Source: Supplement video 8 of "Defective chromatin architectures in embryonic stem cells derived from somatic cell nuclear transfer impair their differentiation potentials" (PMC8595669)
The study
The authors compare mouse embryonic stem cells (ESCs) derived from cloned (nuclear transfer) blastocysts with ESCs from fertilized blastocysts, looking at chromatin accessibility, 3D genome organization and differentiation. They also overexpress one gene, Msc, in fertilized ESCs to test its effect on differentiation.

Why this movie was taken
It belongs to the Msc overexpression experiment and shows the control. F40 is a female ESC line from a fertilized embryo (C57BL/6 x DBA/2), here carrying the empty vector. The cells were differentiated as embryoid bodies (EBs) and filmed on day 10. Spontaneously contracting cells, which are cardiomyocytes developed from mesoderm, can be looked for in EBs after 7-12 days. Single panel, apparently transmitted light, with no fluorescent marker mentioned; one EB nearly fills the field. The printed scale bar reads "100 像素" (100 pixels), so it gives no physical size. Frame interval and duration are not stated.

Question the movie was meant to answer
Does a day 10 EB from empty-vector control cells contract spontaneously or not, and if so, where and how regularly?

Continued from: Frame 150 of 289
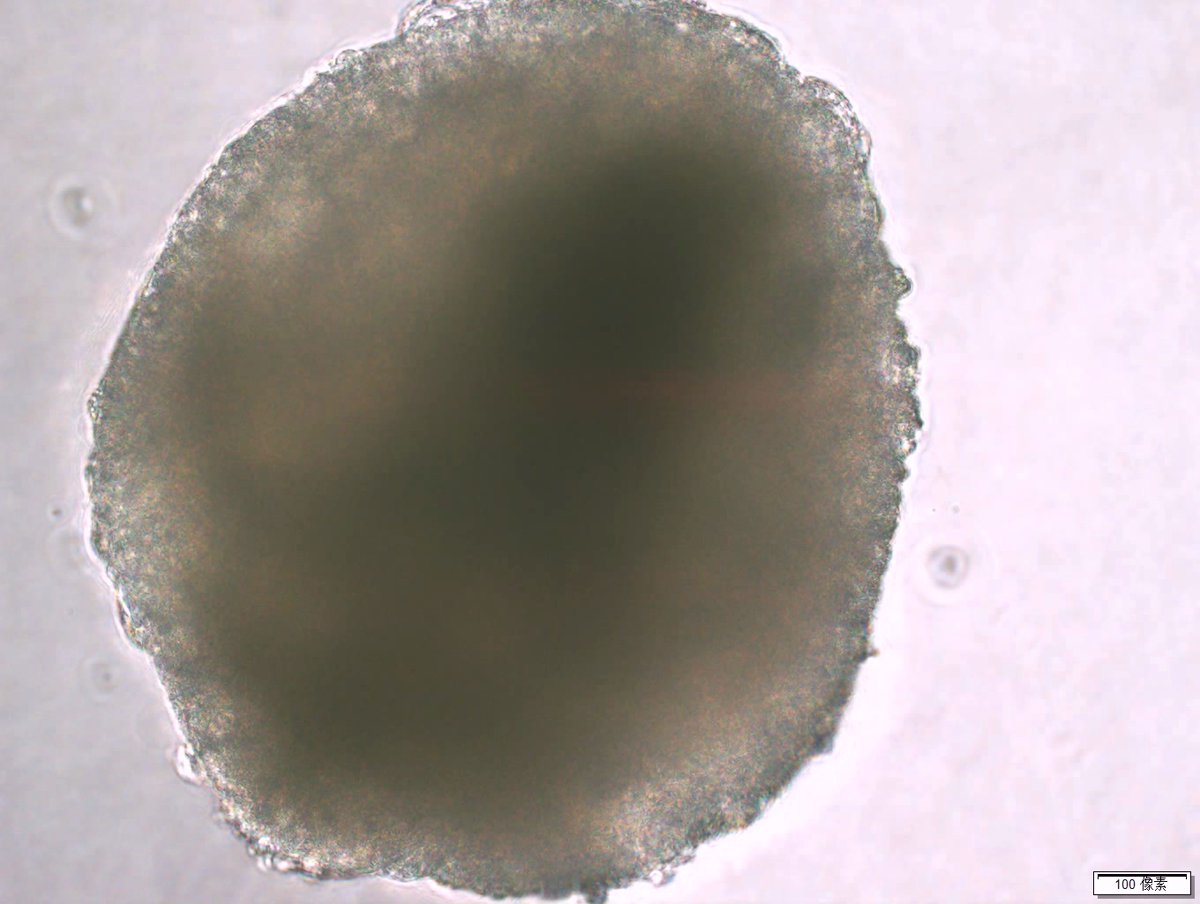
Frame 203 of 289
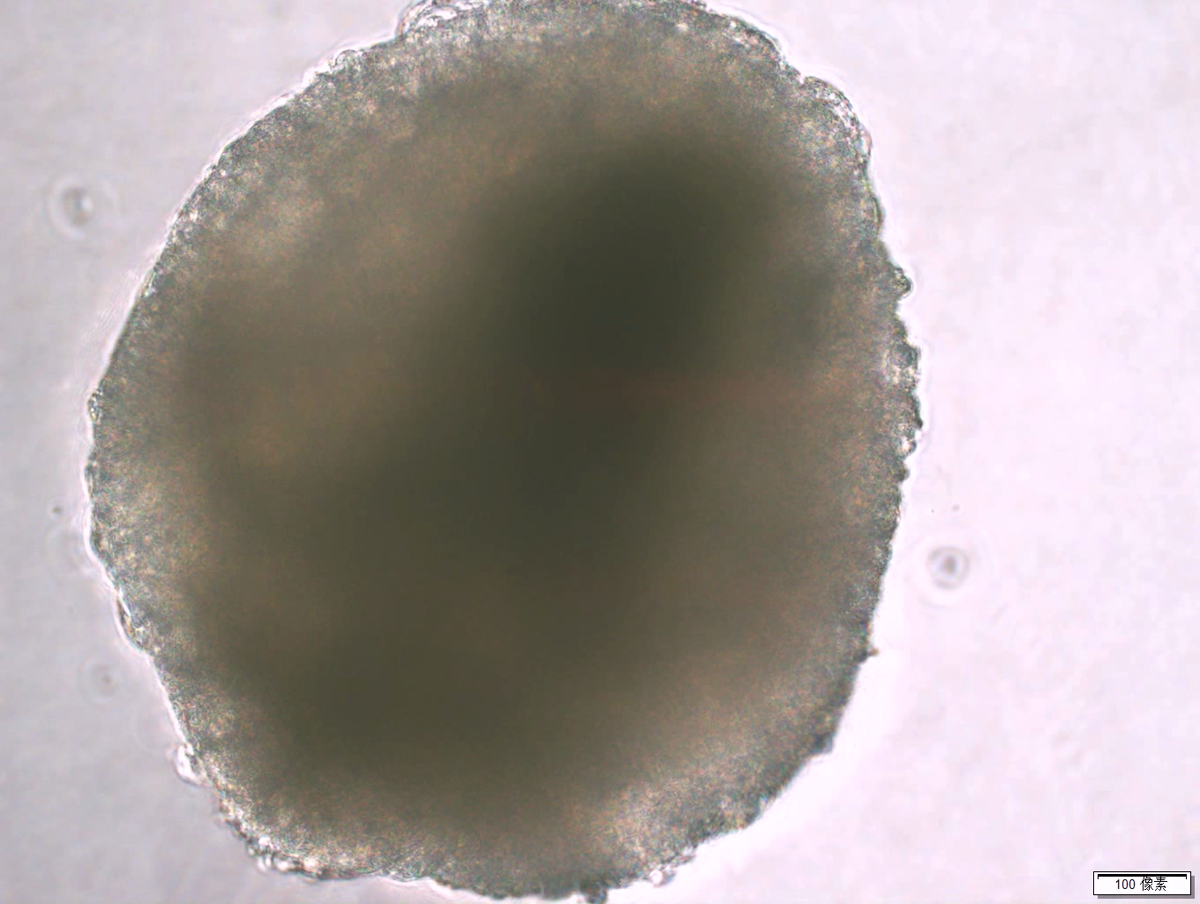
The embryoid body beats seven more times by frame 203, at about the same spacing as before. Frame 203 catches the end of the latest contraction: the protrusion's flank is almost back at rest, and the opposite flank sits slightly outside its resting position before it creeps inward again. This order, with the opposite flank recoiling ahead of the protrusion's flank, recurs through the beats.

A fixed order fits either a contraction that starts and ends earlier on one side, or a body anchored and shaped so that one side springs back faster; separating these would need a map of calcium or voltage. The granular tissue is carried along with little rearrangement, since the cells keep their neighbours and the resting outline hardly changes. The rim shows no net shrinkage or shedding, so repeated pulling does not visibly damage this aggregate.

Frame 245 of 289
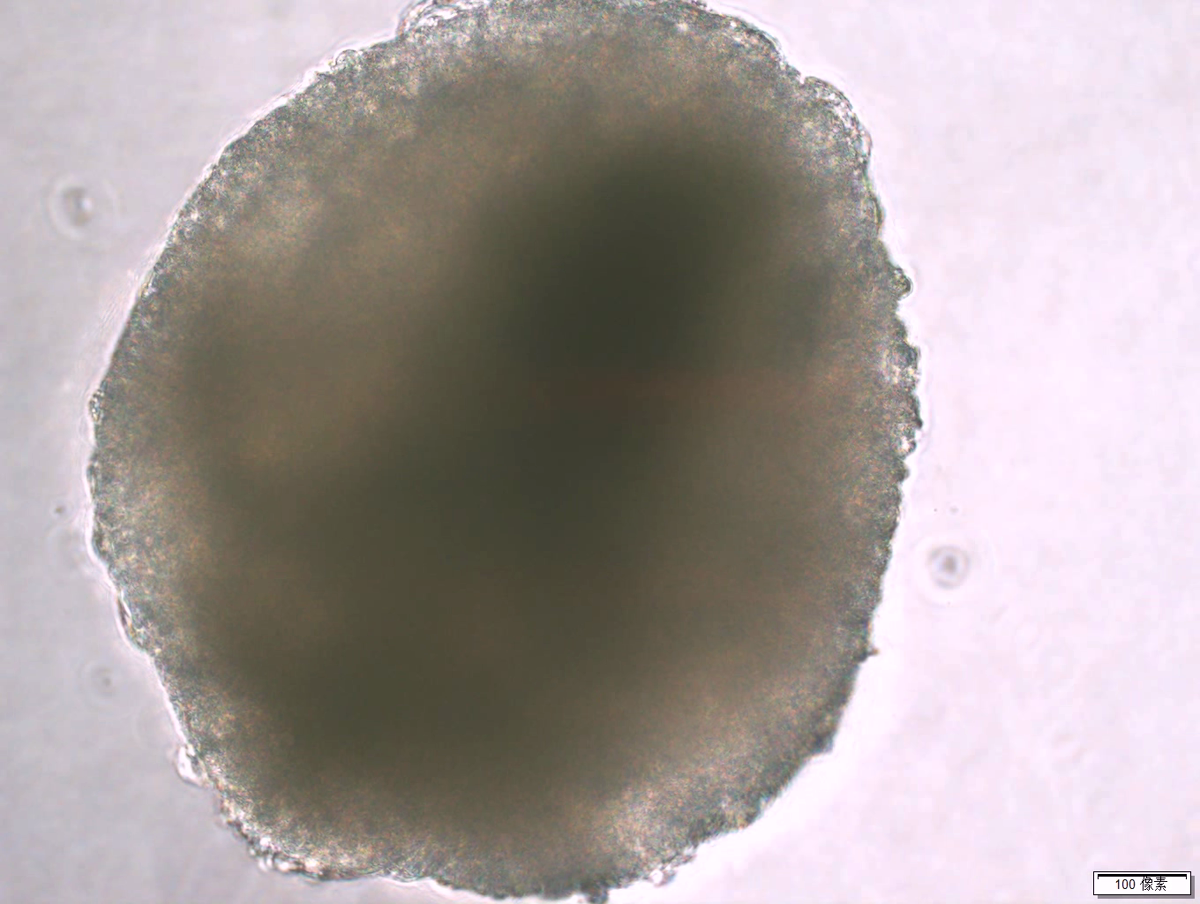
The embryoid body is between beats at frame 245, after five more contractions since frame 203. The protrusion's flank and the pole nearest the darkest core are at rest, while the opposite flank is already shifting inward ahead of the next beat. The intervals are now slightly longer, nearer seven and a half to eight frames than seven.

A small slowing like this could come from cooling or a change in the medium on the microscope stage, because pacemaker depolarization is sensitive to temperature and ions; that is a guess, and uneven frame timing could also contribute. The strength of each pull has not faded, so the contractile cells still load and release calcium well enough to shorten fully. This vector control therefore holds a persistent rhythm into the last fifth of the recording.

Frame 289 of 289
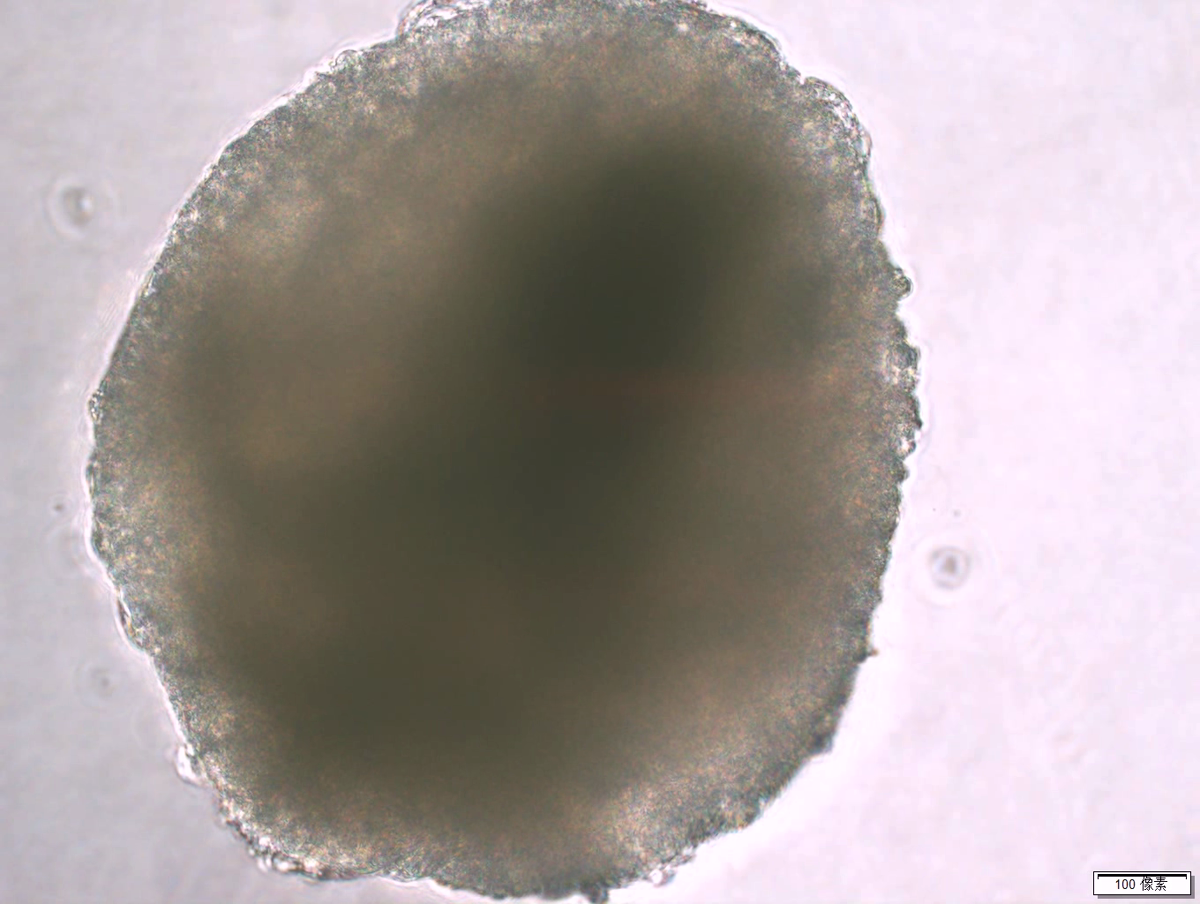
The embryoid body beats to the end of the recording, with six more contractions after frame 245. The last peaks around frames 285 and 286, and by frame 289 the protrusion's flank has returned to rest. The movement keeps its form: the flank opposite the protrusion and the pole nearest the darkest core move in while the protrusion's flank moves out, by about 0.3% of the body's width.

For the movie's question, this vector-control embryoid body contracts spontaneously and fairly regularly on day 10: 39 beats in 289 frames, about 7.3 frames apart. Some of its cells have therefore probably become cardiomyocytes with working pacemaking, sarcomeres and enough coupling to act together. Tissue converges most during each beat just inside the rim on the shoulder between that pole and the flank opposite the protrusion, making this the best candidate for the contracting patch, though a source deep in the opaque core could also pull there. No rate in beats per minute follows without the frame interval, and one aggregate cannot show how often this line beats.

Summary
In embryoid bodies generally, mesoderm-derived cardiomyocytes beat when pacemaker-like cells depolarize, calcium activates sarcomeres, and gap junctions spread excitation. A patch must then pull on passive neighbours, so the visible movement can be small. This day 10 vector control beats throughout. After settling over frames 1 to 4, it contracts to a first peak at frame 7 and repeats this 39 times by frame 289. In each beat the flank opposite the pointed protrusion and the pole nearest the darkest core move inward, while the protrusion's flank moves outward, by about 0.2 to 0.3% of the body's width; particles in the medium do not follow. The pull takes about two frames and the release about three. Most of the motion carries the aggregate as a solid body, and the rest is true local shortening. The tissue returns to nearly the same resting outline after every beat, without growth, collapse or shedding. No physical times are available.

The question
Yes, this control embryoid body contracts spontaneously. The beats are fairly regular, 7.3 frames apart on average with a spread of about one frame, part of which comes from two repeated frames in every ten. The spacing lengthens slightly, from about 7.1 frames in the first third to 7.7 in the last. The site is less certain. Tissue converges most, by roughly 2%, just inside the rim on the shoulder between the pole nearest the darkest core and the flank opposite the protrusion, with weaker convergence beneath that pole; the opaque core cannot be read. Without a frame interval no rate follows. In the companion movies, one Msc-overexpressing body each from F35 and F40 shows no such rhythm, whereas the F35 vector body, an unmodified F40 body and a nuclear-transfer body all beat. This suggests that Msc suppresses beating, but single bodies cannot establish how often.

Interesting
1. A cardiomyocyte patch may lie in the shoulder where tissue converges, with its force carrying the rest of the aggregate. Confidence is moderate for the region and low for its depth. Calcium or voltage imaging would locate the source, cardiac troponin T staining would locate muscle, and loss of movement with blebbistatin or nifedipine would confirm the mechanism.

2. The flank opposite the protrusion recoils about a frame before the protrusion's flank, overshoots outward, then creeps inward until the next beat. This recurs through the movie. It could reflect spread of excitation across the body or uneven elasticity and anchoring; a calcium map at a known, higher frame rate would separate them.

3. The darkest core tissue is elongated and off-centre rather than concentric. The asymmetry persists from frame 1 to 289, but its cause is uncertain: thicker tissue, dense differentiated cells, or cell death from poor oxygen supply. Sections stained for cleaved caspase-3, a hypoxia probe and lineage markers would tell these apart.

